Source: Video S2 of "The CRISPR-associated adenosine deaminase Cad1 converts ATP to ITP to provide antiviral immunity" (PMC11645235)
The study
The authors place Cad1, a protein with a CARF domain fused to an adenosine deaminase domain, in a type III-A CRISPR-Cas system on a plasmid in Staphylococcus aureus RN4220, and test what it does during phage infection.

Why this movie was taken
It is one of a set comparing CRISPR variants. This one is most likely cells with both Cad1 and nuclease-active Cas10, with a spacer (spc14) against an early-expressed phage transcript. Phage ΦNM1γ6-GFP expresses GFP early in its lytic cycle, so green reports infected cells. Single panel: phase contrast (grey) with GFP (green), in a microfluidic plate. The printed label appears to name the medium flowing (BHI). Methods: one image every 2 min for 17 h; 1 h medium, 15 min phage, then medium. The file has 481 frames (16 h at that interval), so exact timing is unsure. No clock is visible in the two frames seen. Scale bar 5 µm.

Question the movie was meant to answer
How do cell number, cell appearance and GFP signal behave over time when these cells are exposed to phage?

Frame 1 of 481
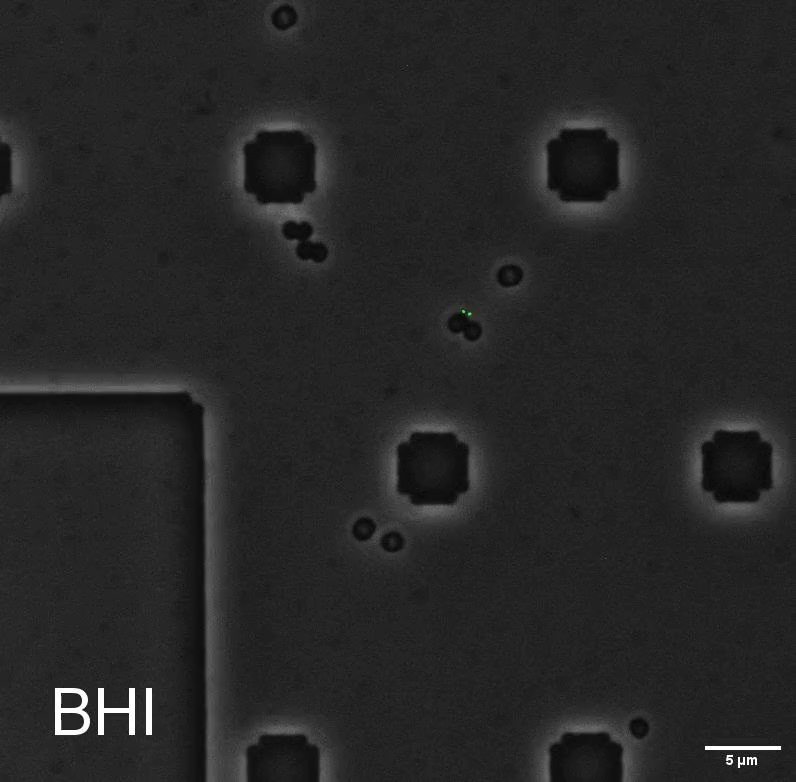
Staphylococcus aureus cells are founding a small population here, before phage should have reached them. Each is a coccus about 1 µm across or slightly larger that divides through a mid-cell septum. About a dozen are present, as single cells, a pair and a chain of two joined pairs, so several have divided recently or were seeded still attached. Their bodies are dark and compact in phase contrast, meaning dense, intact cytoplasm with no sign of lysis. The square pillars and the large block belong to the chamber, through which BHI feeds the cells.

ΦNM1γ6-GFP normally injects its DNA, transcribes early genes including GFP, replicates and lyses the host. In type III-A systems generally, crRNA pairing with a phage transcript activates Cas10, which cuts DNA and makes cyclic oligoadenylates. These bind CARF domains, which should switch on Cad1's deaminase and alter the adenine nucleotide pool. If this strain has both arms, the experiment asks whether infected cells lyse, stop growing, or clear the phage and recover.

The cells show no GFP filling their cytoplasm, consistent with no infection yet. Two pinpoint signals lie at the edge of one pair and are much smaller than a cell, so they are probably fluorescent debris or background rather than early phage expression.

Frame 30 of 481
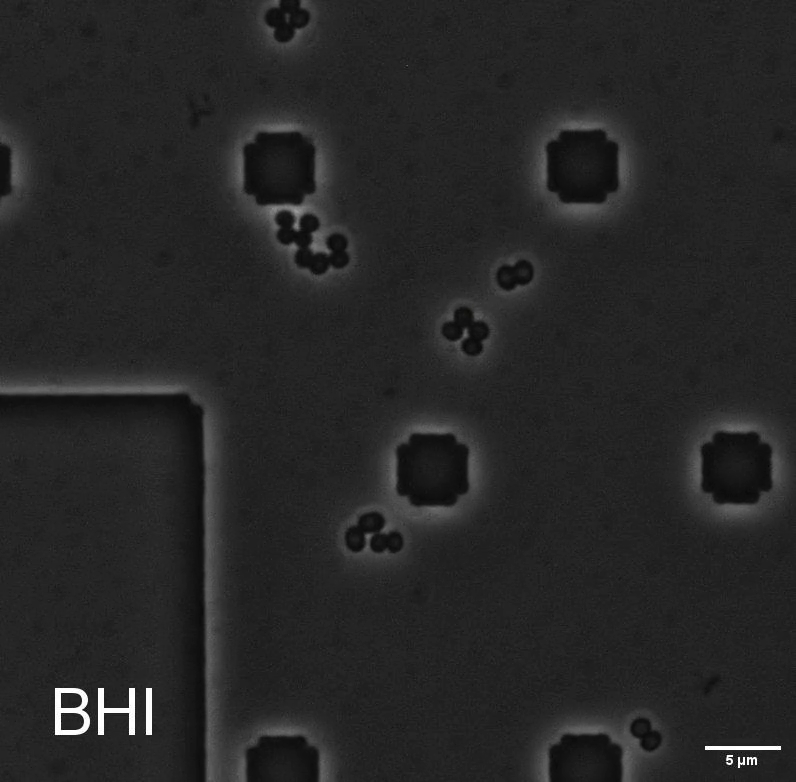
The cells are growing and dividing in BHI with no sign of infection. The population goes from about 11 to 24 cells in roughly an hour at the stated 2-min interval. That is slow for *S. aureus* in rich medium, where doubling can take about 30 min, so some cells are probably still recovering from loading. The CRISPR plasmid may also slow growth, but this movie cannot test that.

Division is asynchronous. The two singles near the central pillar split first, the chain of four becomes eight only late, and the topmost cell has divided twice. Cells enlarge before splitting into two smaller daughters, which stay attached. The pair that carried the pinpoints becomes a four-cell cluster by dividing across its original axis, fitting the changing division planes known in *S. aureus*.

Those pinpoints soon vanished and that pair divided normally, so they were not early phage expression. With no cytoplasmic GFP or lysis, this is the uninfected growth baseline.

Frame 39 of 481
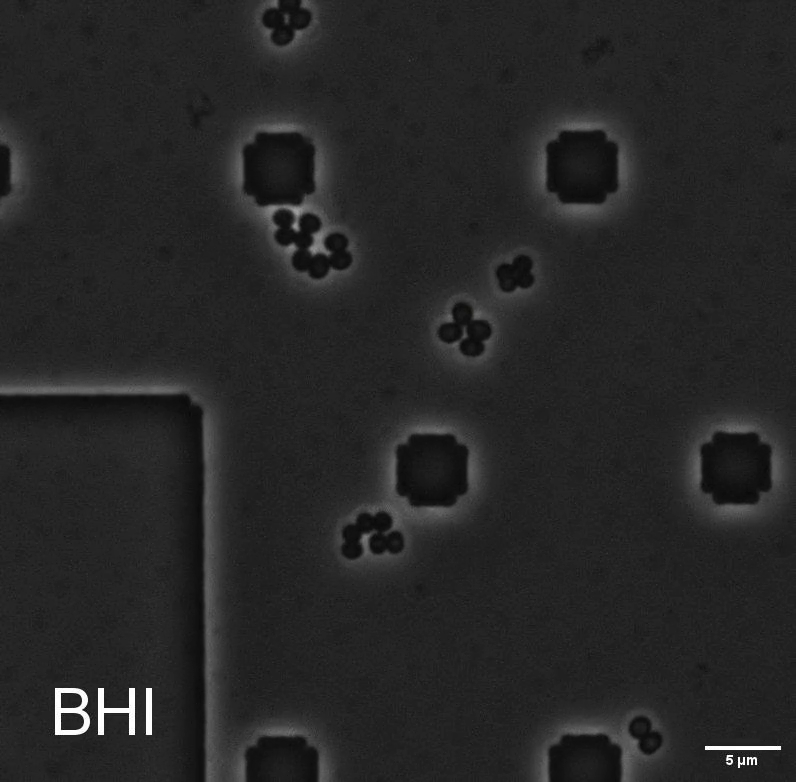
The cells have now had their brief phage exposure, and none visibly responds yet. The label adds GFP-NM1 just after the previous frame and returns to plain BHI by this one. That fits 1 h of medium then 15 min of phage, so the 2-min interval looks right.

Growth continues through the exposure, from about 24 to 28 cells. The two enlarged cells below the central pillar split first, one shortly after the other. The isolated pair follows, its cells dividing one after the other to form a compact tetrad. The other cells do not divide, though those in the neighbouring foursome enlarge. Each split appears within a frame or two, fitting the abrupt daughter separation known in *S. aureus*.

No cell shows GFP or lyses. Phage particles are too small to resolve here, so some may already have adsorbed or injected DNA. Early transcription, translation and GFP maturation take time, so this silence cannot yet separate uninfected cells from newly infected ones, or show whether Cas10 or Cad1 is active.

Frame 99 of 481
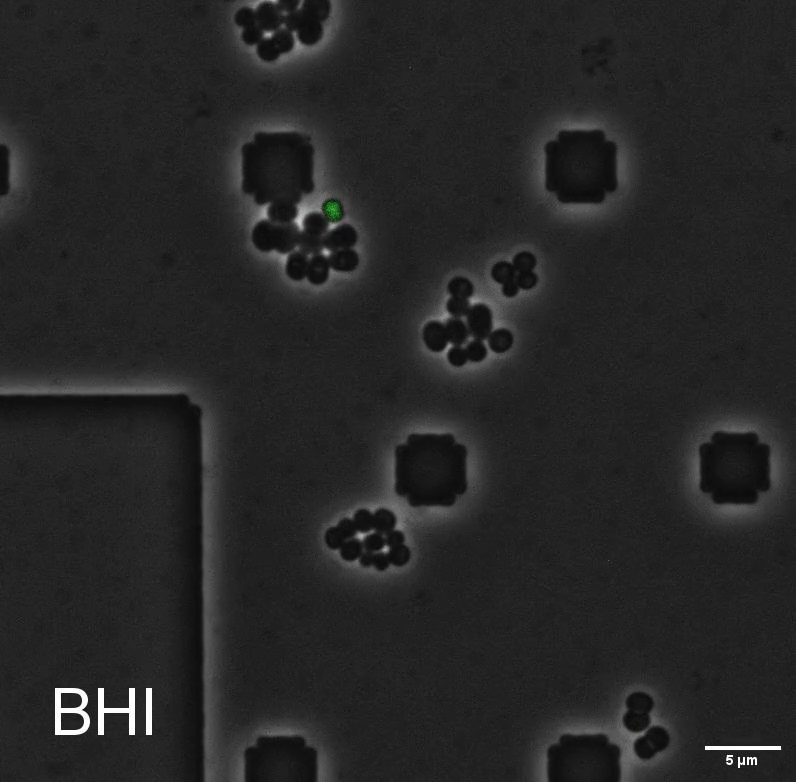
The population slows down after the phage has passed, and at least two cells express early phage genes without lysing. Cell number goes from 28 to nearly 50 in two hours, a doubling time over 2 h against about 1 h before phage. Cell area in the groups rises by a similar factor, so growth itself slows, not only division. The cluster beneath the upper-left pillar mostly enlarges (8 to about 11 cells), the compact tetrad does not divide, and only the central foursome and the group below the central pillar roughly double.

In that cluster one cell switches on GFP about 25 min after the phage left, is bright by about 50 min, and stays single as neighbours nudge it outward. A second cell, against the pillar, glows at a small fraction of that level from about 35 min, fades by the end and does not divide. A trace signal in the lower-right group is near the detection limit.

More cells may be infected than glow: in related type III-A experiments, most infected cells targeting an early transcript show no GFP [PMC11708336]. In a companion movie on the same phage schedule nearly all cells turn GFP-positive and most have lysed by this time; none lyses here. Immunity has probably stalled these infections, with Cas10 and Cad1 not separable, and without a no-phage control the slowdown is not proven to be immune.

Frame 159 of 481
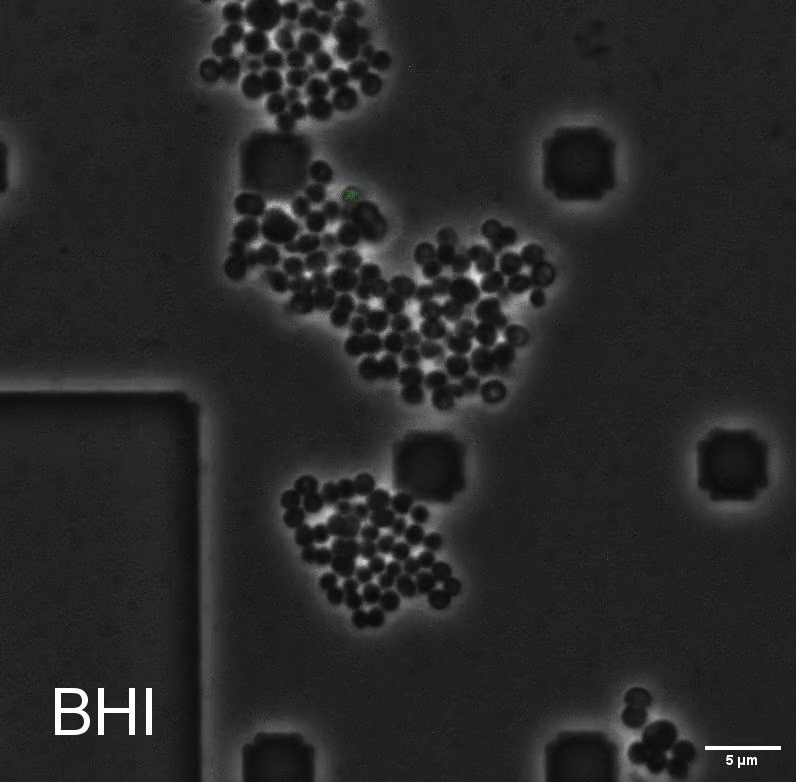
The population recovers its growth rate, while the cells that expressed GFP stay undivided. GFP-negative cells rise from about 50 to just under 200, doubling about hourly and faster late in the interval. Enlarged, septated cells in the infected cells' own cluster hold back until past mid-interval and then split quickly into smaller daughters, and the two central colonies merge. In the compact tetrad one cell enlarges and divides, so it was delayed rather than permanently arrested. This timing suggests release from a temporary pause; in related type III-A work, Cas10's DNase helps clear phage DNA so that arrested cells can regrow [PMC11708336].

The bright cell's signal falls roughly sevenfold without division, so dilution cannot explain it. Early-gene expression has probably stopped, with bleaching, degradation, leakage or a change in height also possible. In the last few minutes the signal starts to rise again, so the fall was not simply terminal loss. The fainter cell beside the pillar drops to background and still does not separate, and the upper pair at the lower right also stays two cells. An enlarged neighbour of the bright cell shows a trace of signal for under an hour, too weak to call a new infection.

No cell lyses abruptly. Any phage made is not visibly spreading, but this cannot be assigned to Cad1 over Cas10.

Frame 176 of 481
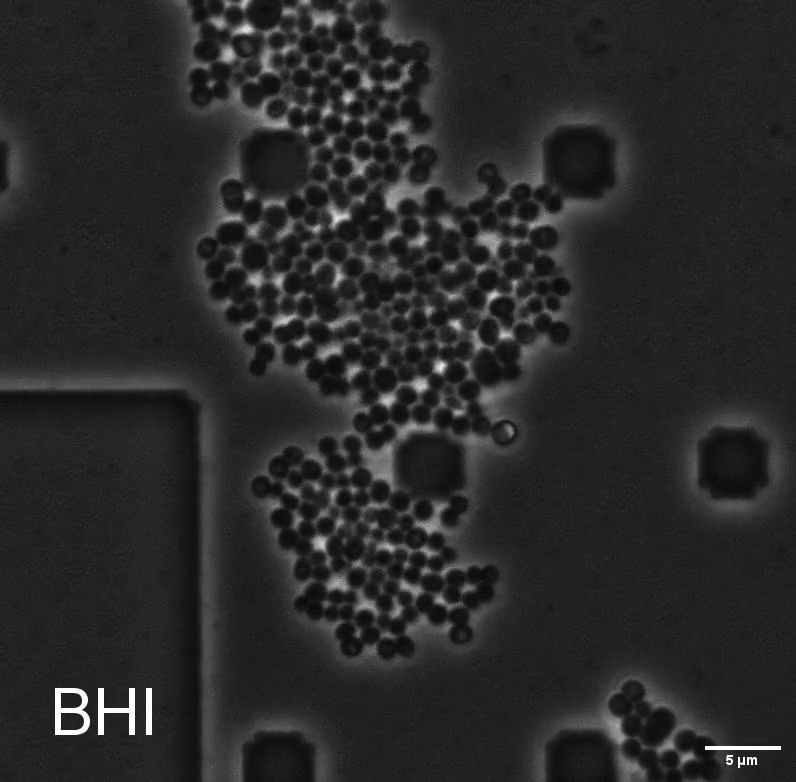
The GFP-negative population is now dividing at full speed, while the brightly infected cell is lost from view, apparently carried off rather than lysed. Over about 34 min cells rise from just under 200 to about 350, doubling in under 40 min, and division pushes the upper colony into the central mass.

The bright cell's GFP roughly doubles within the first few minutes and then holds at about half its earlier plateau. So fast a rebound suggests that height or focus caused part of the earlier dimming, though renewed expression is possible. As the colonies close around it, the cell shifts about 2 µm in one frame as an intact dark body still carrying GFP, and in the next frame it is gone. That fits dislodging and wash-out better than lysis, and no ghost is left. It never divided in the nearly 4 h it was visible. No neighbour becomes GFP-positive, though late infections would need longer to show.

The fainter GFP-expressing cell beside the upper-left pillar now shows a septum but does not separate. At the lower right, the pair with the trace signal also stays two cells while its neighbours divide. Beside the central pillar, a GFP-negative cell becomes phase-bright and stays undivided; it may have lost cytoplasm or be out of focus, and infection is not shown.

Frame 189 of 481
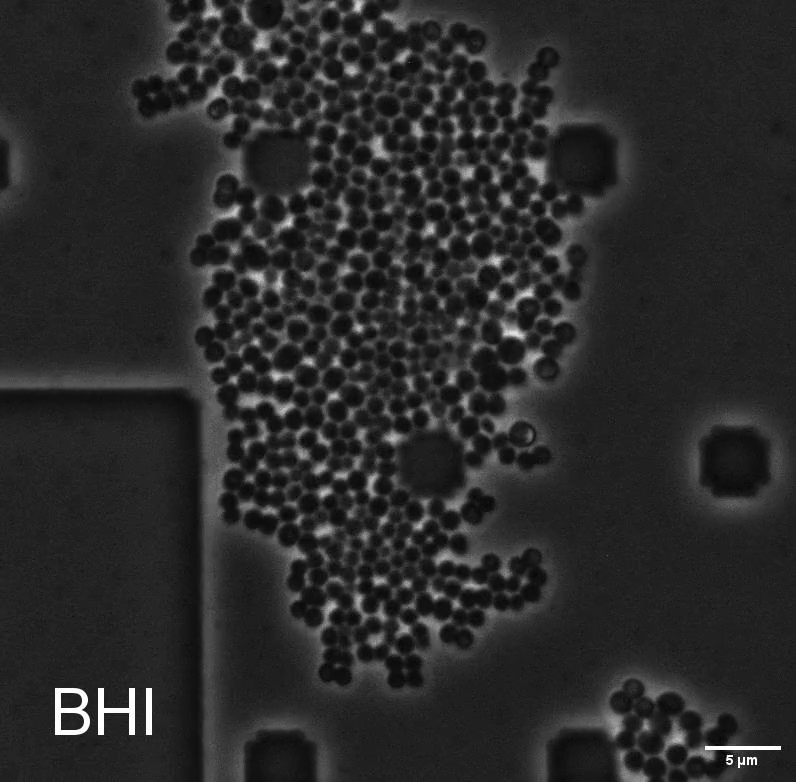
The GFP-negative population keeps growing in BHI, and there is no sign of a second round of infection. Over about 26 min it expands roughly one-and-a-half-fold, to perhaps 500 visible cells, consistent with a doubling time well under an hour. Cells divide throughout the mass, and the accumulating daughters push older cells outward, closing the gaps above and below the central colony until the groups form one sheet around the pillars. The small lower-right group grows more slowly.

No cell gains GFP in the half hour or so since the brightly infected cell was lost. If that cell was carried off intact, as its displacement suggests, it released no phage among these neighbours. The fainter GFP-expressing cell beside the upper-left pillar stays a joined, septated pair as cells around it divide, so its division remains blocked although it is still intact. Neither behaviour isolates Cad1's role.

A few other cells remain conspicuously large among their dividing neighbours, notably at the right of the mass, so division may be delayed there. The phase-bright cell beside the central pillar also stays single, now looking more like a pale ring, which strengthens the case for lost cytoplasm. Without GFP, neither can be attributed to infection.

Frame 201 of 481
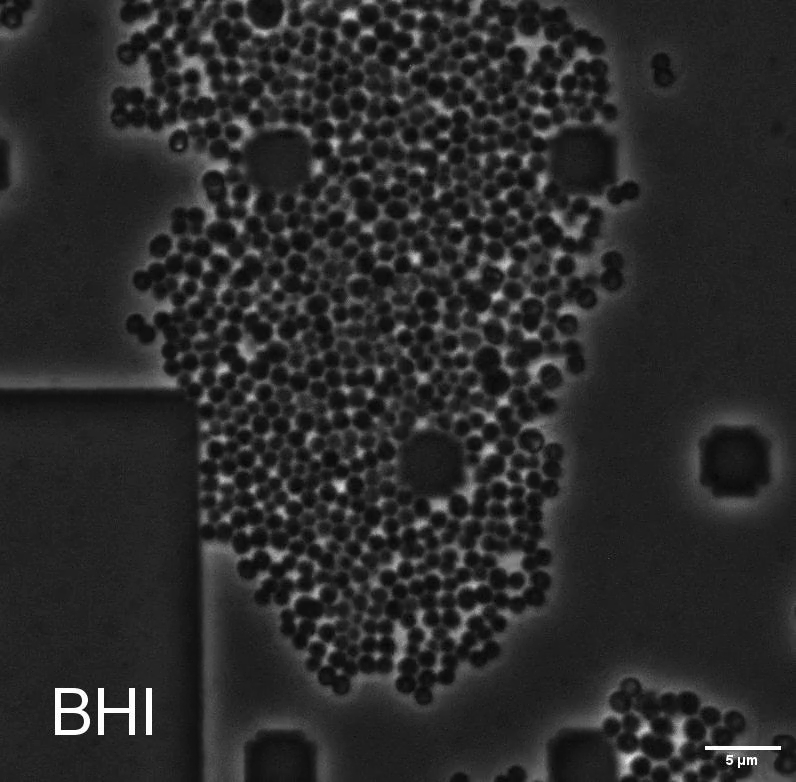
The GFP-negative population keeps growing, and its expansion is now shaped by crowding. Over about 24 min it rises by perhaps a third, to roughly 650-700 visible cells, though cells leaving the field make this a minimum. Divisions throughout the sheet push daughters outward: cells reach the chamber block early and spread along it, while the notch below the central pillar closes late. The lower-right group adds only a few cells.

Still no cell shows GFP, so there is no visible second wave about an hour after the infected cell vanished. This fits little phage release or wash-out, and many of these cells may never have met phage. It does not isolate Cad1's role.

Large, dark cells at the right of the mass remain undivided, so their division is probably delayed for unknown reasons. The pale-ring cell beside the central pillar also stays single but darkens again; focus therefore probably contributed to its pallor, weakening my earlier case for lost cytoplasm.

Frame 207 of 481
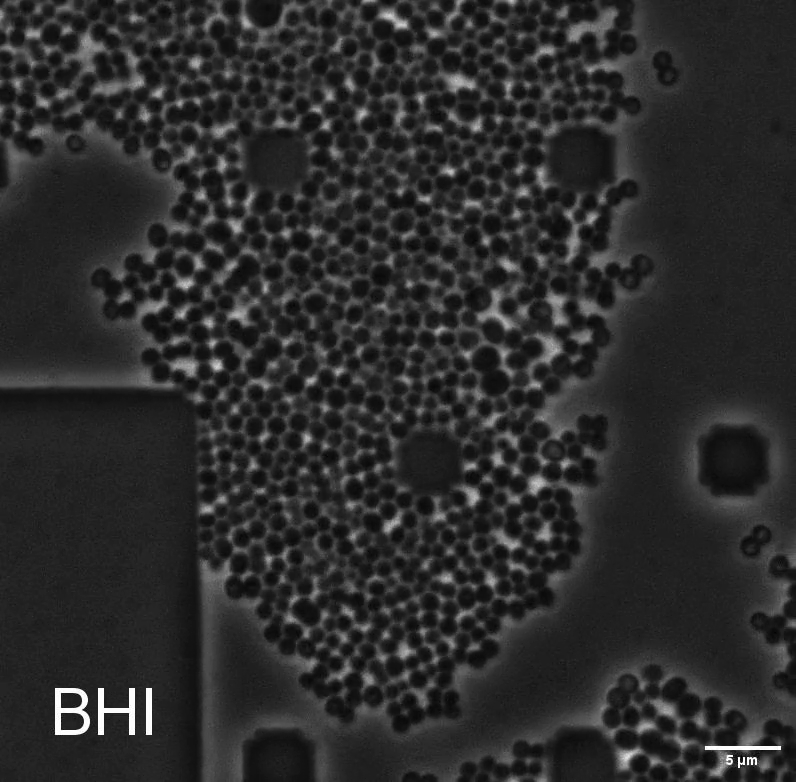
The GFP-negative population keeps growing and now joins a neighbouring colony. Over about 12 min, roughly 650-700 visible cells become perhaps 850, but this includes immigrants: cells at the upper left advance into view and abruptly bridge the last gap, so the increase overstates local division. Other groups enter from the right, and one loose pair appears there within a single frame, too fast for growth and probably carried by flow.

Division within the sheet pushes its lower and right margins outward. Beside the central pillar the right margin splits into a cleft, so cells there are shoved apart as well as packed together. The lower-right group barely grows.

No cell gains GFP over an hour after the infected cell vanished, and the incoming colonies are also GFP-negative, so visible infection remains rare. The large, dark cells right of centre stay undivided. The ring-like cell beside the pillar pales again and stays single; its fluctuating contrast still cannot distinguish altered cytoplasm from focus.

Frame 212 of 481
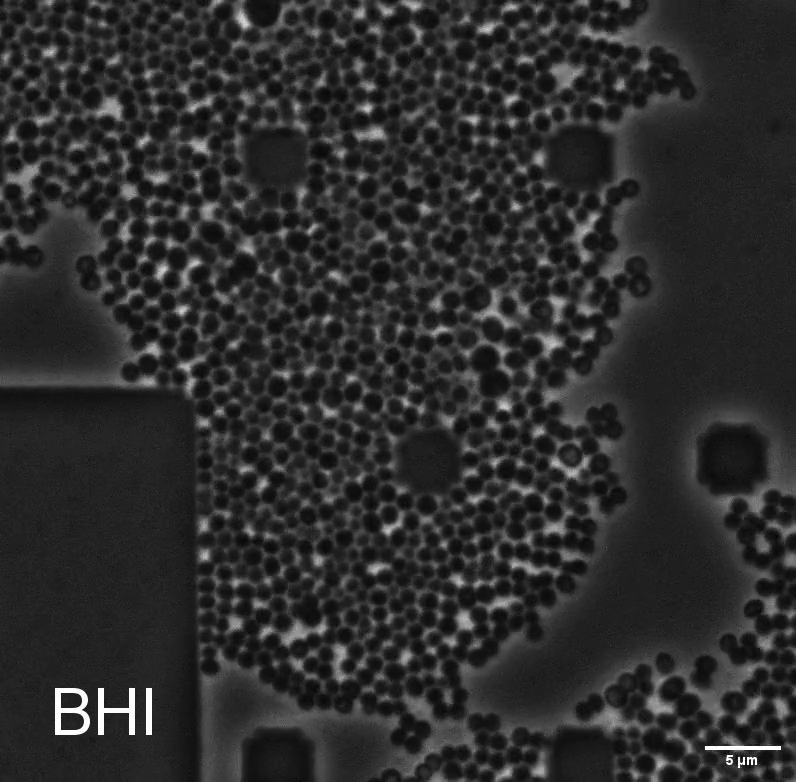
The GFP-negative population keeps growing, and its separate colonies are now converging. Over about 10 min, perhaps 850 visible cells become around 1,000, but part of that gain is immigration. Cells from the upper-left mass advance into the bay above the chamber block, and others enter from its outer side, so the bay shrinks from two directions. Below, the sheet's margin pushes along the block and nearly meets the colony at the bottom. Division inside a packed layer probably drives this, because margins advance steadily while cells stay in contact.

Flow also moves cells: a loose pair appears beside the right-hand free-standing pillar, then is gone within a few minutes. Incoming small cells pack around the slow lower-right group, so its apparent expansion is mostly recruitment.

No cell shows GFP nearly 80 min after the brightly infected cell was lost, so there is still no visible spread of phage. The large, dark cells right of centre remain undivided, and the pale-ring cell is carried outward, still single.

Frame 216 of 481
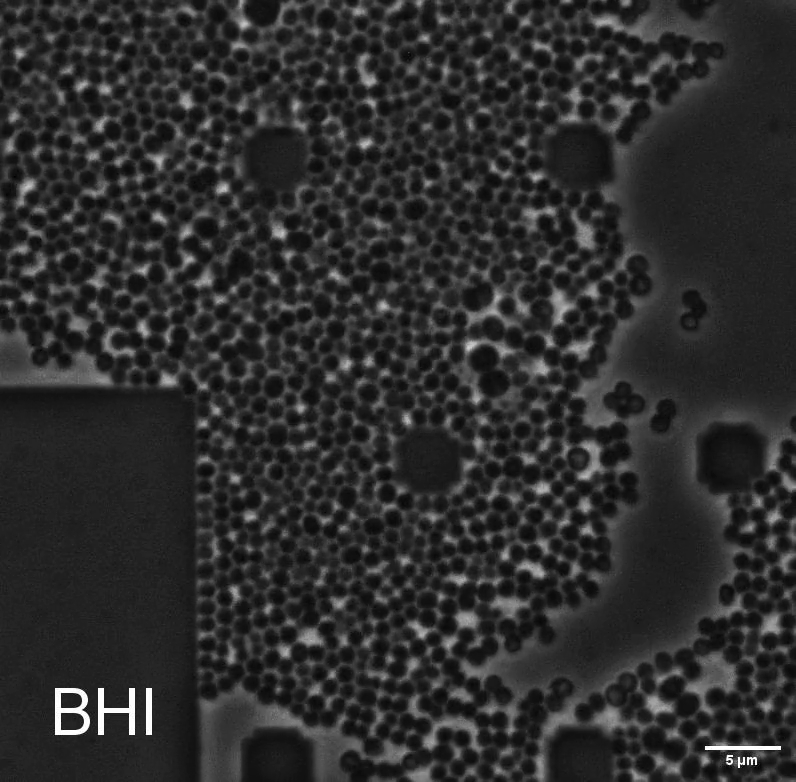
The GFP-negative population keeps packing the chamber, filling space much faster than local division could in about 8 min. Above the chamber block, the upper-left margin advances nearly 10 µm as a coherent front and leaves only a sliver of the bay open. The push probably sums growth across a large mass beyond the view, so much of the local gain is immigration. The sheet also joins the bottom colony, while the right-hand channel narrows more slowly. Small clumps there appear and vanish within a frame, so flow probably carries them.

Several enlarged cells, including one near the upper-left pillar and the large, dark cells right of centre, stay undivided and barely move as smaller cells rearrange around them. They may be wedged between floor and ceiling, but this says nothing about infection. The ring-like cell also stays single.

No cell shows GFP nearly 90 min after the brightly infected one was lost, so infection still shows no spread. That remains compatible with immunity, little exposure or wash-out.

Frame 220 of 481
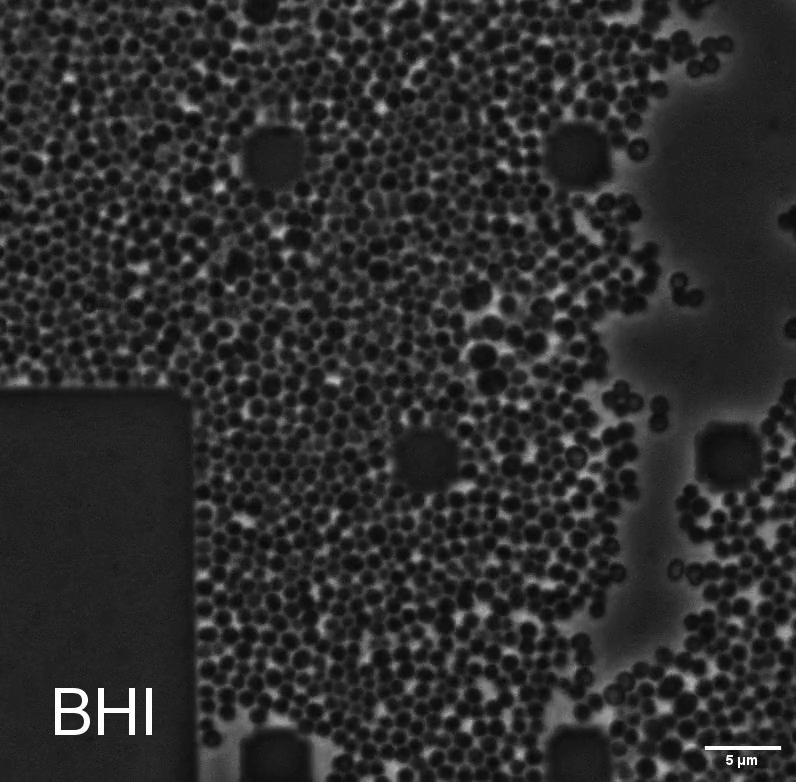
The GFP-negative population has used up most of the open space, so its growth now goes into tighter packing and into the remaining right-hand channel. Within about 2 min the upper-left mass reaches the chamber block and closes the bay. With that outlet gone, cells there pack more closely and the gaps between them shrink, as expected if division and inflow continue against a wall. Below, the sheet and the bottom colony trap a thin pocket and then fill it within minutes. The right-hand colony advances about 3 µm into the channel, farther than the central sheet's margin there.

In the channel, a foursome and a pair stay put while a small clump drifts only slightly. Not all loose groups are therefore swept away by flow, as I implied earlier; some are probably wedged or adherent.

The large, dark cells and the ring-like cell remain undivided. No cell shows GFP just over an hour and a half after the brightly infected one was lost, so infection still shows no spread, for reasons this movie cannot assign to Cad1.

